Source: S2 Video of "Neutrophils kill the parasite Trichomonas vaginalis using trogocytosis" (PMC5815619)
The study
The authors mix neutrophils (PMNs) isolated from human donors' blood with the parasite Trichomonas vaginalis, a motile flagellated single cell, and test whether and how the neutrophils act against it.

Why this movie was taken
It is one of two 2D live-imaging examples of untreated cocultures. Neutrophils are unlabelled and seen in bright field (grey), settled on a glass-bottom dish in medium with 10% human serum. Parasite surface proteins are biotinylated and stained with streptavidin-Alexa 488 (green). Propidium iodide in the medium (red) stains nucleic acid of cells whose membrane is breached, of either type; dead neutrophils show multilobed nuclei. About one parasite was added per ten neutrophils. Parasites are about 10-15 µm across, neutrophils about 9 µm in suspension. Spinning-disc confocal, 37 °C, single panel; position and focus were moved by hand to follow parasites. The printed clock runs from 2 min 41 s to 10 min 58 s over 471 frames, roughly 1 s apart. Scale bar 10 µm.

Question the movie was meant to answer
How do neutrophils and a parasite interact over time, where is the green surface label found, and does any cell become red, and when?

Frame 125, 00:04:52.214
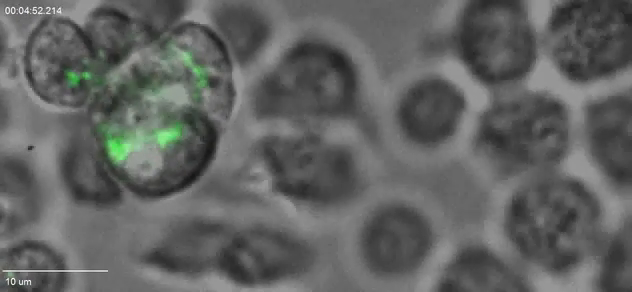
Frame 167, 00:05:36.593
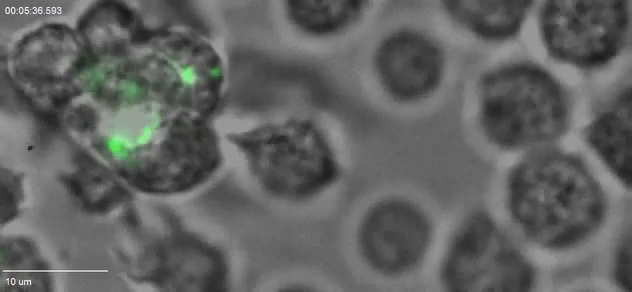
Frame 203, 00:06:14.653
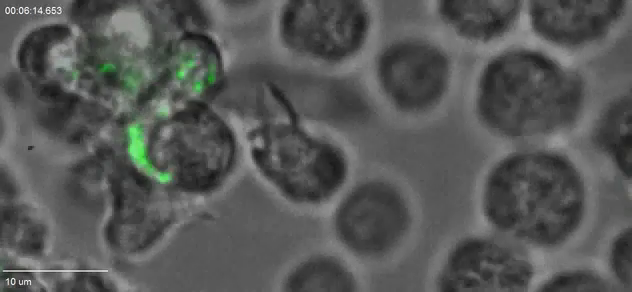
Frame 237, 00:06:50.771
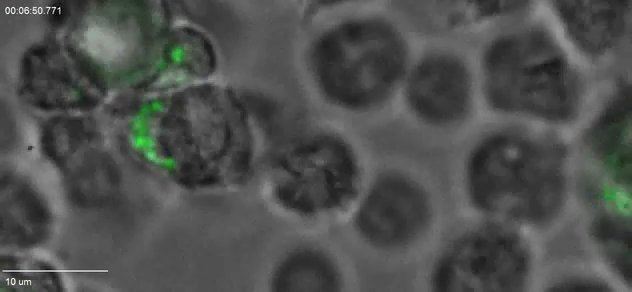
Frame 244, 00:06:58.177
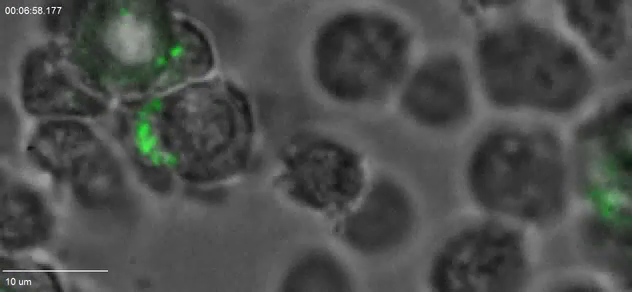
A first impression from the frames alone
The same change from smooth strand to beads occurs in two different neutrophils. Seen: in the right-hand neutrophil, a fairly continuous line of label at 4:52 appears as an arc of separate spots at 5:02. In the lower neutrophil, a smooth curved strand about 6 µm long at 6:14 is a beaded crescent by 6:42-6:58. Inference: neutrophils may draw out a membrane tube that pearls or is cut into pieces, giving several fragments from one pull instead of many separate bites. Established: membrane tubes under tension can pearl. If this holds, counting spots would overestimate the number of bites.

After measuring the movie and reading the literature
Strand-to-beads change confounded by refocusing and display clipping
In two neutrophils the green parasite label looks like a strand first and beads later, but in one the beads were already there as the picture came into focus, and in the other the focus was elsewhere during the change, so the movie cannot show a tube breaking into pieces.

The needed test, one strand followed at fixed focus without a gap, cannot be run on this movie: an unbroken change was seen in 0 of 2 neutrophils. Tests that could be run gave a split result.

When neutrophils attack Trichomonas, green parasite surface appears inside them as spots counted as bites. The first reader saw a strand become beads in two neutrophils and proposed that one pull may give several pieces.

In the right-hand neutrophil (1 of 2) refocusing explains most of it. The line at 4:48-4:52 sharpens as the operator brings the plane into focus: bright-field sharpness rises from 1.05 to 1.61, maxima from 3 to 5-8. The two main maxima are already 1.6-1.8 um apart at 4:51-4:52, as at 5:02. Against this, frames 122-123 do not resolve them, and frame 147, at matched bystander focus, has a deeper gap than 125 (0.36 against 0.73).

In the lower neutrophil (1 of 2) the cause is unresolved. Smooth and beaded views are separated by about 18 frames in which focus was elsewhere. The smooth strand is clipped along 50-67% of its axis, and clipping the beaded frames lowers their modulation to the same level. Frame 201, just before and less clipped, is more uneven (0.169). But a further test came out against clipping: in the mostly unclipped tail, modulation is 0.069-0.094 at 204-205 and 0.117-0.275 in all 28 later frames. The number of tail peaks did not change, 1-2 both times. A small difference in plane at the label or real splitting could explain that. The strand is 1.1-1.5 um wide and the later crescent 2-3 um longer, so a thin tube dividing in place is not what was recorded.

Of two other movies, 0 show an unbroken change. S1 has a line joined to the parasite through a neutrophil, lost as the view changes; S3's render hides the threads. The paper's Fig 4E gives the best support, in 3D: a knobbed thread at 1:22 and dots in line at 1:30, one example, marked as one bite. Fig 5A shows a contact patch and increasing spots, which fits splitting or repeated bites.

Seen: two changes of appearance in one cluster. Untested: whether strands split, and whether by pearling, cutting or otherwise. The nearest paper is the source itself; what is left is only the inference that spot counts may exceed pulls. Judgement: mainly artefact of focus and display in one cell, undecided in the other.

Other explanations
1. One drawn-out piece really separates into several (about 25% in at least one cell). For: tail test; 125 against 147; Fig 4E thread then dots; S1/Fig 4A line joined to the parasite. Against: 0 of 2 cells followed without a gap; lower strand averages 1.1-1.5 um wide, more a patch than a thin tube; later crescent 2-3 um longer, so not the same outline divided; tail peak number unchanged. Pearling or cutting as the mechanism: untested.
2. Separate bites or vesicles collect at the cell edge (about 15%). For: longer crescent with an extra upper bead. Fig 5A vehicle panels show spots in the neutrophil while a bright patch persists at the contact, which fits either rival. Against: no arrivals tracked.
3. Compression noise: beads persist for tens of frames, so unlikely alone. 
4. Labelled flagella: label-positive filaments occur on parasites with Jurkat cells (S7 Fig); possible for thin threads, unlikely for the wide strand.

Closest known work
Nearest: PMC5815619, the source (opened). Fig 4E shows a thread and later dots with the same cells and label in 3D. Left as new: only the argument that such dots could inflate bite counts, which is inference and not shown here.
PMC5524646 (opened, passages): Entamoeba eats through narrow tunnels and forms 'trogosomes'; the eater is the amoeba, and beading of one strand is not in the passages read.
PMC3022012 (opened, passages): macrophages take antibody label from B cells as submicron puncta; no strand stage in the passages read.
PMC12716991 (opened, passages): macrophages pinch off pieces of about 1 um depending on target tension; no beading tube in passages read.
PMC7536067 (opened, passages): review by the same group; 3-8 bites, fate unknown.
PMC10998815 (opened, passages): bovine neutrophils, Tritrichomonas; no strands in passages read.
PMC12345268 (opened; the search returned only the abstract): strain differences; no strands mentioned there.
PMC7018976, PMC5576516 (search openings only): beaded nanotubes; cutting of pulled tubes.

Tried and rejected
Clipping as the whole explanation for the lower cell: rejected by the tail test. Blur as the whole explanation there: blurring frame 228 lowers modulation only to 0.116 at 4 px, and to 0.094-0.128 for 230 and 240. My first report said the tail difference was visual only; it is now measured. Sharpness as a focus match was replaced by bystander-cell power spectra, which have no sign. S1 as a clean repeat: rejected, the view changes as the line is lost. The bead-pair search failed at 123 and 131 and is unreliable at 122. No pearling test: tube diameter is unresolved.

